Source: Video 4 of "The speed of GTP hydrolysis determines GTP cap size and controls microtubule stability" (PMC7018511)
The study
The authors purify recombinant human tubulin, wildtype or with a mutation at the residue that catalyses GTP hydrolysis, and use microscopy of purified proteins (no cells) to ask how hydrolysis relates to microtubule behaviour and to the binding of end binding (EB) proteins.

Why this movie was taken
It is the wildtype case for EB3 binding. Short stabilised microtubule seeds are fixed to the glass, and 12 µM wildtype human tubulin with GTP and 20 nM human mGFP-EB3 are added at 30°C. Magenta is the unlabeled microtubules, seen by interferometric scattering (iSCAT); the seeds have no separate colour. Green is mGFP-EB3, seen at the same time by TIRF fluorescence. One merged panel. The printed clock (min:s) runs from 01:00 to 09:26; the methods give acquisition at 1 frame per second for 10 min, but the file has 97 frames, about 5 s apart by the clock. Scale bar 5 µm.

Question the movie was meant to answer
Where on wildtype microtubules is EB3 found, if anywhere, and how do its signal and the microtubules change over time?

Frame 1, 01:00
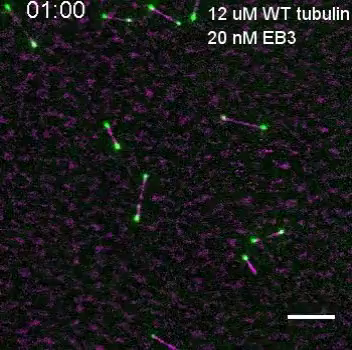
This is a microtubule assembly system rebuilt from purified parts. Stabilised seeds anchored to the glass template the growth of αβ-tubulin dimers, which add at both ends carrying GTP on β-tubulin. Other work shows that once a dimer is buried, contacts from the next α-tubulin trigger hydrolysis of that GTP. A growing end therefore carries a short cap of recently added subunits over an older, strained GDP lattice, and losing the cap lets the polymer shrink (catastrophe). EB proteins are known to prefer the cap, but which nucleotide state they recognise is debated. Wildtype tubulin, which can hydrolyse GTP, is the reference for the mutant, and the test is whether mGFP-EB3 stays at the ends or spreads along the lattice.

By one minute, EB3 already sits in compact spots at the microtubule ends, while the shafts between, about 2 to 5 µm long, carry little of it. Most microtubules have a spot at both ends, so plus and minus ends probably both offer EB3 sites; polarity cannot yet be assigned. One short microtubule has EB3 at one end only, so its bare end may be paused, shrinking or simply the seed's end. Growth is the likely state, but a single frame cannot show it, nor where seed gives way to new lattice.

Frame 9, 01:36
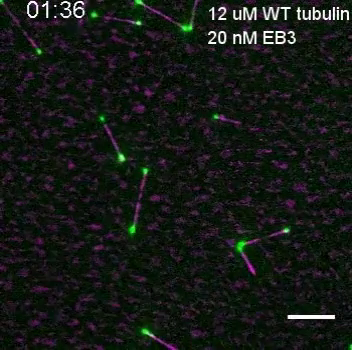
Wildtype microtubules are growing while keeping EB3 confined to their tips, and one end has now undergone catastrophe. The two central microtubules lengthen from about 4.6 to 6.5 µm and 2.6 to 4.7 µm, with EB3 riding outward at both ends and little on the lattice left behind. New sites must therefore form at the tip as older ones disappear, probably as GTP hydrolysis and its following steps mature the lattice. Their faster ends advance at roughly 2 µm/min, their slower ends nearer 0.7-1.3; the faster are probably plus ends.

On the microtubule to their right, EB3 fades from one end by 01:14, before clear shortening. That end then loses about 2.5 µm, mostly between 01:19 and 01:25 (over 20 µm/min), and holds through 01:36, perhaps at the stable seed. Its opposite end keeps EB3 and grows, so cap loss is local. The bare end noted earlier neither grows nor shrinks, favouring an exposed seed end or a pause. Brighter spots where separate microtubules meet are overlapping tips.

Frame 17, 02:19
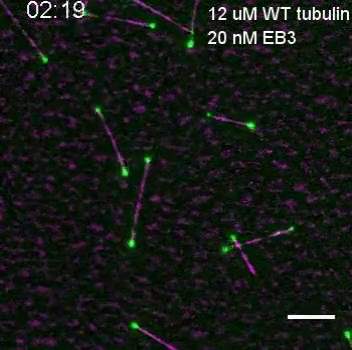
The end that underwent catastrophe has resumed growth and regained EB3, showing that the loss was reversible. It is still bare at 01:40, but carries a strong EB3 spot by 01:46 and has added about 1.2 µm by 02:19. Regrowth began where shrinkage stopped, probably at the stable seed, so fresh GTP-tubulin has likely rebuilt the cap. This points to EB3 recognising a state of newly added lattice rather than the end as such. Its opposite end grows more slowly, with a weaker, flickering spot, as expected if slower addition leaves fewer unmatured subunits.

Both central microtubules keep lengthening, to about 7.2 and 9.1 µm, while EB3 thins behind their tips. Two overlapping tips have grown past each other and now carry separate EB3 spots.

The shallower of these crossed microtubules shows an exception to tip-only binding. At 02:12 a second EB3 patch appears on its shaft, about 1.9 µm behind its slow right tip, and by 02:19 it has moved some 0.4 µm outward. In earlier EB3 assays, rear comets like this mark protofilaments that lagged behind and are regrowing toward the tip (PMC6035287), so new sites may be forming on an incomplete end. The steeper one's bare end stays put and unlabelled, further linking EB3 to active assembly.

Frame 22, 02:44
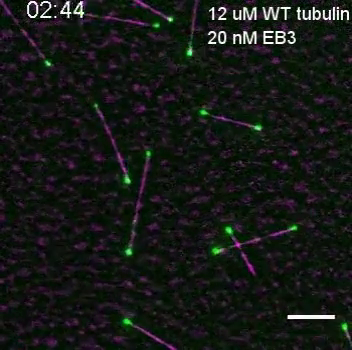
A second end has undergone catastrophe and begun to recover, while most others kept growing. On the microtubule at the top, whose tip crossed a neighbour and carried only faint EB3 at 02:19, about 2.7 µm of lattice vanished between 02:23 and 02:29. That implies shrinkage of at least 25 µm/min, over ten times faster than growth, as expected when strained GDP lattice loses its cap. Shortening then stopped with the tip nearly bare; EB3 returned within about 10 s and is bright by 02:44, before clear regrowth. A short stretch of fresh GTP-tubulin probably suffices to create its sites. Whether this was a rescue within GDP lattice or a stop at the seed is unclear.

On the shallower crossed microtubule, the EB3 patch behind the right tip keeps moving outward at about 3.4 µm/min, faster than that tip, which barely advances and is nearly bare at 02:29. The patch reaches the tip by 02:40, and the joined spot is then much brighter. This fits lagging protofilaments completing a thin, unstable end, although single protofilaments are not resolved.

The central microtubules reach about 8.5 and 10.5 µm at unchanged rates, their new lattice still losing EB3. The slower end of the previously recovered microtubule now holds a strong spot while advancing at roughly 1.4 µm/min, so its earlier weakness cannot be explained simply by end identity.

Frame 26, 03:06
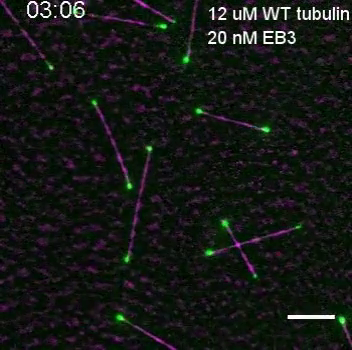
A long-dormant end has begun recruiting EB3, while another has lost its EB3 without yet shrinking. In the crossed pair, the end that stayed bare for about two minutes gains a small spot by 03:01-03:06 with almost no visible extension. A short new cap has probably formed there, which fits a delay in starting growth rather than a permanently blocked end. Seeds are known to template growth stochastically, often with a longer lag at the minus end.

At the top, one of two neighbouring tips dims at 02:55 and is bare by 03:01, yet its lattice persists at 03:06, slightly beyond its 02:44 position. As before the first catastrophe, EB3 sites disappear before any visible shortening; if its cap has matured away, collapse may follow, but a pause is possible.

The central microtubules reach about 9.5 and 11.8 µm without accumulating EB3 along their shafts, so new sites and lattice maturation remain roughly balanced at these growing tips.

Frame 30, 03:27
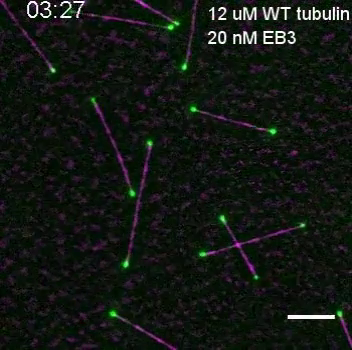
The bare tip at the top has escaped catastrophe: it regains EB3 by 03:12-03:16 and ends about 0.35 µm farther out, with no visible shortening. Its EB3 loss was therefore a pause or brief thinning of the cap. This corrects any reading of EB3 loss as committing an end to collapse; the cap probably fell below what EB3 reports, yet enough stabilising subunits remained, or arrived in time, to rebuild it.

No end visibly shrinks in this interval, so assembly dominates. The long-dormant end of the crossed pair keeps a small EB3 spot, brighter by 03:27, but extends only about 0.15 µm, so EB3 can mark even a very slowly growing cap. The recovered microtubule to the right of the central pair now adds roughly 2 µm/min at both ends, reaching about 8.7 µm; short-term rate alone is thus a weak guide to polarity. The central microtubules reach about 10.6 and 13 µm, still without EB3 building up along their shafts.

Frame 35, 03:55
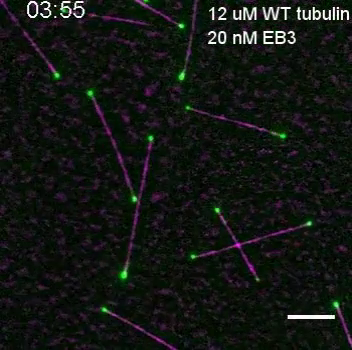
Another catastrophe begins at the top, again after its EB3 is lost. One of the two neighbouring tips keeps a bright spot at 03:38 and loses most of it by 03:44, while its lattice persists through 03:48. By 03:55 roughly 3 µm has gone, implying at least 25 µm/min, and the exposed end carries no visible EB3. Probably the cap matured faster than growth renewed it, leaving GDP lattice to peel apart. Its neighbour stays bright and grows, so the failure is specific to one end rather than due to falling tubulin supply.

The upper end of the longer central microtubule also dims at 03:48, but is bright again by 03:55 without shrinking, so thinning raises risk without dictating collapse.

On the microtubule to the right, the faster end now adds about 2.5 µm/min with strong EB3, the other about 1.2 with weak EB3. This fits faster addition maintaining more unmatured sites, as does the long-dormant end, now fainter and barely extending.

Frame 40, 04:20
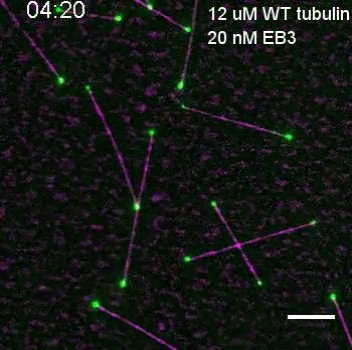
The depolymerising microtubule at the top has been rescued, and its end has rebuilt EB3 sites. A further 3 µm or so is gone by 04:05, so the bare end seen at 03:55 was not where shrinkage finally stopped. EB3 is back by 04:10 and bright by 04:20, with at most about 0.25 µm of regrowth. As before, a short layer of fresh GTP-tubulin probably suffices; a stop at the seed or within the GDP lattice remains possible.

The long-dormant end is now clearly elongating, adding about 0.45 µm (roughly 1 µm/min) with flickering EB3. This confirms delayed growth rather than a blocked end. On the microtubule right of the central pair, the faster end's EB3 dims around 03:59-04:05 as growth slows, then brightens without shrinkage, as if the cap thinned and refilled.

The central microtubules reach about 13.5 and 16.2 µm. The shorter one's lower tip now meets its neighbour's shaft without recruiting EB3 along that older lattice.

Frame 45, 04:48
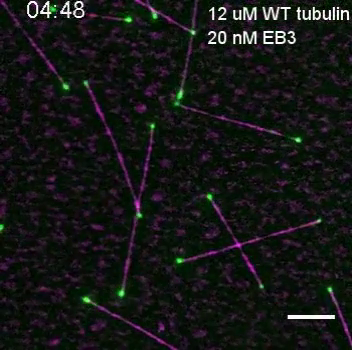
No end undergoes catastrophe in this interval. Every end that can be followed elongates with EB3 at its tip, so cap renewal is keeping ahead of lattice maturation. The end at the top that appears to be the rescued one adds about 1.1 µm (roughly 2.4 µm/min), matching ends that did not collapse; rescue has therefore restored normal assembly, not just a static cap.

The shorter central microtubule's lower tip crosses its neighbour and advances at about 2 µm/min. EB3 leaves with the tip while the crossing stays unlabelled, so the bright spot at 04:20 marked a tip cap, not the contact. The central pair reaches about 15 and 18 µm without visible EB3 build-up along the shafts.

The long-dormant end still grows slowly, near 1 µm/min, and its EB3 dims at 04:31 before partly returning. The end at the lower right dims at 04:37 and recovers; neither shrinks, again consistent with transient cap thinning.

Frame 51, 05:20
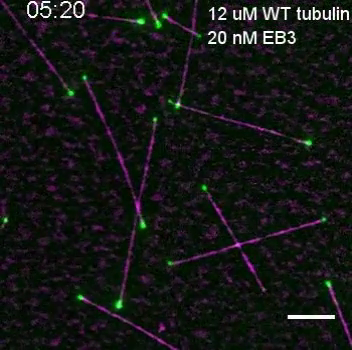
Another catastrophe strikes at the top, on the microtubule whose right end collapsed at 02:23-02:29; this time its left end fails, having grown out of the field. At least 3.4 µm of its lattice disappears mainly between about 05:03 and 05:14, and by 05:20 the newly exposed end carries bright EB3. The break in assembly is therefore followed within seconds by new EB3 sites, as in earlier rescues. Shrinkage stops about 0.8 µm short of where the right-end collapse had stopped, so the two events leave the same small central piece standing. A short stable seed there is now a likely barrier. Its right end keeps EB3 and grows about 0.7 µm, again showing that cap loss is local to one end.

Elsewhere growth continues. The two lower tips of the central pair advance at about 2 µm/min and their upper tips more slowly, bringing the microtubules to roughly 17 and 20 µm, still with little EB3 on older lattice. The lower end of the steeper crossed microtubule is almost bare at 05:20 after flickering, yet has extended about 0.5 µm; as thinning has often reversed, collapse is not assured. The lower-left tip dims and recovers without shrinking.

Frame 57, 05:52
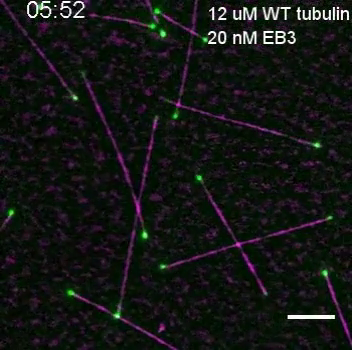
No end undergoes catastrophe, but several slower-growing ends now carry little EB3 while their lattice persists. The longer central microtubule's upper end loses most of its EB3 by 05:31 and stays faint through 05:52, adding only about 0.3 µm. The shorter one's upper end fades by 05:46, and the left end of the microtubule to their right fades by 05:31 while still extending almost 1 µm. The nearly bare crossed end noted at 05:20 has not collapsed either. EB3 loss can thus last over 20 s without collapse; probably few EB3 sites remain, but enough stabilising subunits hold the tip.

Both lower central tips keep bright EB3 and add about 1.2 µm (2.3 µm/min), bringing the microtubules to roughly 18 and 21 µm. The end exposed by the last catastrophe at the top regrows about 0.9 µm, so its new EB3 did mark resumed assembly. Nearby, a tip passes a neighbour's shaft and takes its EB3 with it, leaving the crossing unlabelled.

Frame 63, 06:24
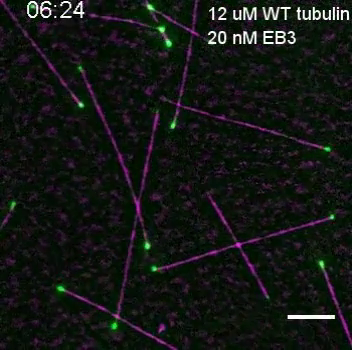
The steeper crossed microtubule undergoes catastrophe at its upper end, which had been growing with bright EB3 until about 06:07. EB3 fades at 06:13 and is nearly gone by 06:18 with the lattice still in place; about 2.5 µm then disappears by 06:24, at least 25 µm/min. A well-decorated tip can thus lose its cap within about 10 s. Its lower end, weakly marked since 05:20, instead adds about 0.5 µm, so brightness at one moment does not predict survival.

At the top, the right end of the previously rescued microtubule loses most of its EB3 by about 06:13-06:18 as it reaches the printed label. Its lattice still runs up to the label at 06:24, so no shortening is seen, although the very tip is hidden.

Faint ends elsewhere recover differently. The shorter central microtubule's upper end regains EB3 by 05:56 and grows about 0.6 µm; the longer one's brightens, then is bare again at 06:24 without shrinking. Both lower tips keep growing at about 2.2 µm/min. The longer one's passes its neighbour and leaves the crossing unlabelled, so EB3 still tracks new lattice.

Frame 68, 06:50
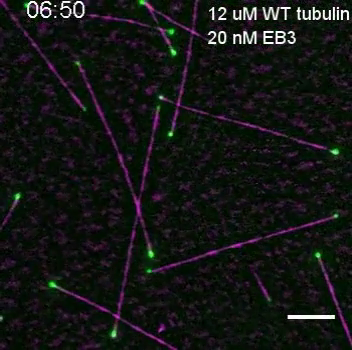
The catastrophe on the steeper crossed microtubule runs on until only a short piece remains, showing that wildtype lattice that has lost its cap is unstable over long distances. Its upper end loses another 9 µm or so between 06:24 and about 06:39-06:46, roughly 35 µm/min. It passes straight through the crossing and leaves the neighbour intact, so the contact neither halts depolymerisation nor spreads it. Shrinkage then stops with about 3.5 µm left, and the end stays without visible EB3 through 06:50. The seed is a likely barrier, and a new cap has not yet formed. The lower end survives with a weak EB3 spot, extending about 0.3 µm.

EB3 loss elsewhere is still reversible. The left end of the microtubule right of the central pair regains EB3 by 06:28. The longer central microtubule's upper end brightens at 06:35-06:39, then fades without shrinking. The upper-left tip also becomes nearly bare by 06:50 after growing about 0.6 µm; its lattice persists. The lower central tips still add about 2.2 µm/min, so the collapse does not reflect a general loss of growth.

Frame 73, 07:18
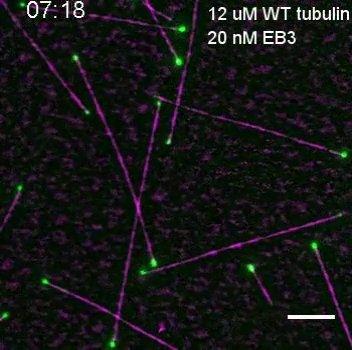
The remnant of the steeper crossed microtubule has been rescued, after a longer wait than in earlier rescues. Its upper end stays without visible EB3 through 06:56, more than 30 s after depolymerisation began, then gains EB3 by 07:00 and a strong spot by 07:07. It then adds about 0.6 µm by 07:18, roughly 2 µm/min, so normal assembly returned without a slow build-up. Such a lag would fit restarting from a seed, though the stopping point is unproven.

At the remnant's lower end a second EB3 patch appears at 07:00, about 0.8 µm behind the weak tip. It moves outward at some 5 µm/min and joins the tip by 07:11, like the rear patch seen near 02:12-02:40; lagging protofilaments catching up are again the likely cause. The lower end is nearly bare by 07:18 but keeps its lattice.

At the top, the twice-rescued microtubule fails again at its right end, losing at least 3.5 µm between about 07:00 and 07:11. It stops within about 0.2 µm of where that end stopped at 02:29, favouring a fixed seed over chance rescue within GDP lattice; the exposed end carries no visible EB3 at 07:18. A neighbouring tip simultaneously grows about 1.1 µm with bright EB3, so catastrophe remains an individual-end event.

Older lattice otherwise remains largely unlabelled.

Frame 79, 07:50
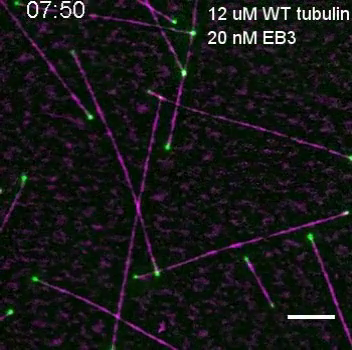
Assembly dominates again: no end visibly undergoes catastrophe, and the last collapsed microtubule has been rescued. Its bare right end at the top shows faint EB3 by 07:22 and sits about 0.5 µm farther out by 07:50. It restarts from the same place as after its 02:29 collapse, so regrowth from a stable seed is more likely than rescue within GDP lattice. The remnant of the steeper crossed microtubule keeps growing from its rescued upper end at about 2 µm/min. Its nearly bare lower end recruits EB3 by 07:28-07:33 and adds about 0.3 µm, so that cap also recovered without collapse.

Other tips thin and refill: the lower end of the long top-right microtubule is almost bare and briefly stalls at 07:28 but is bright by 07:43, and the left end of the surviving crossed microtubule dims at 07:28 and returns. The left-leaning central microtubule's upper tip fades by about 07:43 yet keeps extending, so growth can continue with few visible EB3 sites.

Four growing tips reach neighbours' shafts, three at roughly 2.2-2.5 µm/min; the fourth is the other central microtubule's slower upper tip, which is bright at the contact at 07:33-07:39, then fades. Their EB3 stays at the contact points, with no spread along the older lattice.

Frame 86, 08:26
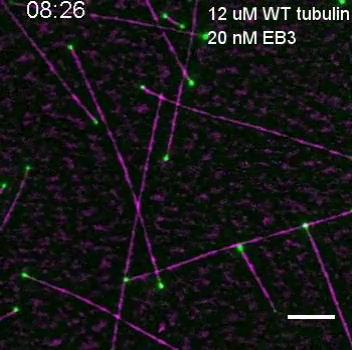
Another catastrophe strikes at the top, again at the left end of the microtubule that lost that side around 05:03-05:14; this end had meanwhile regrown out of the field. At least 3 µm of its visible lattice disappears between about 08:05 and 08:22, and by 08:22 the exposed end already carries EB3, leaving a short piece about 2 µm long with bright spots at both ends. Shrinkage stops within about 0.2 µm of the 05:14 stop. This filament has now failed twice at each end, at 02:29 and 07:11 on the right and at 05:14 and now on the left. The stops bracket a piece about 0.8 µm long, strong evidence for a stable seed there. Its right end dims at 08:11-08:15 yet survives, extending about 0.9 µm.

Three tips that had reached neighbours' shafts have grown past, each by about 1.3-1.4 µm, taking EB3 with them; the crossings are unlabelled, so those spots were growing caps. The central microtubule's upper tip that made the fourth contact loses its visible EB3 there by 08:11. Three other tips now reach older shafts without EB3 spreading along them.

The remnant of the steeper crossed microtubule adds about 1.3 µm above (2 µm/min) and 0.6 below, where EB3 nearly vanishes. The left-leaning central microtubule's upper tip dims, then refills by 08:22 without shrinking.

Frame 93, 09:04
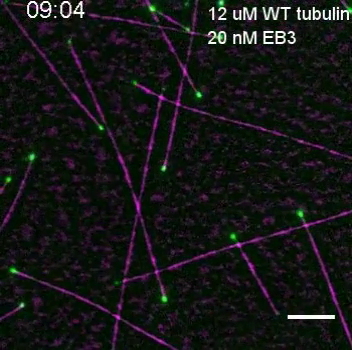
Assembly prevails again: no end visibly undergoes catastrophe, and the short piece left by the last collapse at the top has rebuilt itself from both ends. It doubles from about 2.1 to 4.4 µm, its left end at roughly 2.4 µm/min and its right nearer 1.2. This fits a stable seed with plus and minus ends, though it does not prove one.

The three tips that had just reached older shafts have crossed them, adding about 1.3, 1.3 and 1 µm. EB3 leaves with each tip and the crossings are unlabelled, so those sites again belonged to growing caps.

Cap thinning continues without failure. The remnant's lower end adds about 0.4 µm with almost no visible EB3, and both upper central tips are faint yet gain 0.6-0.7 µm. The tip beside the left-leaning central microtubule dims at 08:43 and recovers by 08:54. The surviving crossed microtubule's left end is now weak too, but its fate is open. Older lattice still gathers little EB3.

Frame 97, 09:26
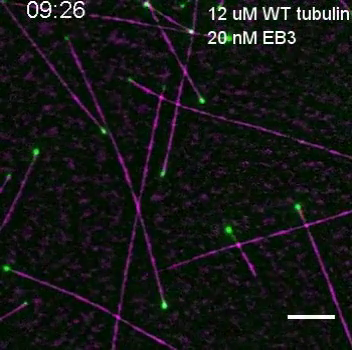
Both crossed microtubules undergo catastrophe at ends whose EB3 had long been weak, settling the fate left open for the shallower one. Its left end loses its last EB3 by 09:19 with most of the lattice still standing, then sheds about 4.5 µm by 09:26, near 40 µm/min. The remnant's lower end, nearly unlabelled and no longer extending, loses a similar length between 09:15 and 09:19, at least 50 µm/min. Scarce EB3 therefore does not force collapse, but thin caps probably leave little margin when growth slows. In contrast, the longer central microtubule's upper tip, dark for most of the preceding minute, carries a clear EB3 spot by 09:09 beyond the shaft it had met, so that cap was rebuilt.

The remnant's lower end then stops and stays bare through 09:26, within about 0.3 µm of where its upper-end collapse stopped and of the end that lay dormant at 01:00. That strengthens the case for a seed there, though it would have to be very short. Its upper end keeps bright EB3 and grows at about 2.3 µm/min. To the end of the movie, wildtype EB3 sites thus remain concentrated at growing tips, while older and collapsing lattice stays largely unlabelled.

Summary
Stabilised seeds template GTP-tubulin assembly. New subunits form a cap that hydrolysis, known from other work, turns into strained GDP lattice. EB3 reports the young tip lattice. From 01:00 to 09:26 most microtubules elongate from both ends. The central pair's lower ends add about 2.1 µm/min and their upper ends about 1.2, probably plus and minus ends. Microtubules of a few micrometres reach about 20 µm or more, while their shafts gather little EB3, so lattice matures about as fast as tips renew it. Single ends undergo catastrophe without affecting their neighbours: about 01:14-01:29, 02:23-02:29, 03:48-04:05, 05:03-05:14, 06:18-06:46, 07:00-07:11, 08:05-08:22, and 09:15-09:26. In those seen at the tip, EB3 is usually lost or much reduced first, and lattice then disappears at roughly 20-50 µm/min or more. EB3 then returns and growth resumes, within about 10 s at 02:29 but after more than 30 s for the steeper crossed microtubule (rescued about 07:00). The two final collapses are not seen to recover.

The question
EB3 is found at growing tips of wildtype microtubules, at both ends, with little on older, dormant or shrinking lattice. Its signal moves outward with each tip, flickers, fades around catastrophe and returns with rescue. Two brief exceptions are second EB3 patches behind a tip that move out and merge with it (02:12-02:40 and 07:00-07:11). The movie answers where and when clearly: compare 01:00, 03:06 and 05:20 (long unlabelled shafts between marked tips), 06:13-06:50 (EB3 loss, collapse, bare end), 07:00-07:18 (EB3 return and regrowth) and 09:26 (bare collapsed ends). It answers why only partly, because nucleotide state is not seen and weak lattice binding below detection remains possible. The paper's companion movie of the slow-hydrolysing E254D mutant, at the same tubulin and EB3 concentrations, shows EB3 patches about 2-3 µm long early on, against about 0.7 µm here. This supports wildtype confinement depending on how fast GTP hydrolysis removes the sites.

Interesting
1. Tips can survive with little EB3. The longer central microtubule's upper tip has no clear spot from about 08:11 to 08:58, yet extends slowly and regains EB3 by 09:09. In washout experiments, rapid shrinkage began once EB-site density fell to about 20% of its maximum (PMC4829414), so tips that look bare may keep just enough cap. The observation is firm, the mechanism uncertain. Single-molecule EB3 counting with tubulin washout would test how many sites precede collapse.

2. The microtubule at the top fails twice at each end (right at 02:29 and 07:11, left at 05:14 and 08:22). Each pair of stops agrees within about 0.2 µm, and together they bracket a piece about 0.8 µm long. The steeper crossed microtubule's two collapses (about 06:46 and 09:19) also stop within 0.3 µm of each other, where its dormant end lay at 01:00. Short seeds would explain these stops and place most rescues at seeds rather than within GDP lattice. Likely for the first, fairly likely for the second; separately labelled seeds would settle it.

3. The rear EB3 patches travel at about 3-5 µm/min, faster than the tips they catch, and the tip is brighter on joining. Lagging protofilaments that regrow along an incomplete end are the known explanation for such rear comets (PMC6035287), and would mean EB3 follows newly added tubulin even away from the extreme tip. Two cases only, so moderate confidence; labelled tubulin would show whether the lattice ahead of the patch is incomplete.

4. The 06:24-06:46 collapse passes through a crossing without pausing or harming the neighbour, and growing tips cross shafts without leaving EB3 behind. Crossings may simply not damage or reset lattice, though real contact is unproven. Confidence is moderate; height-resolved imaging of many crossings would test it.

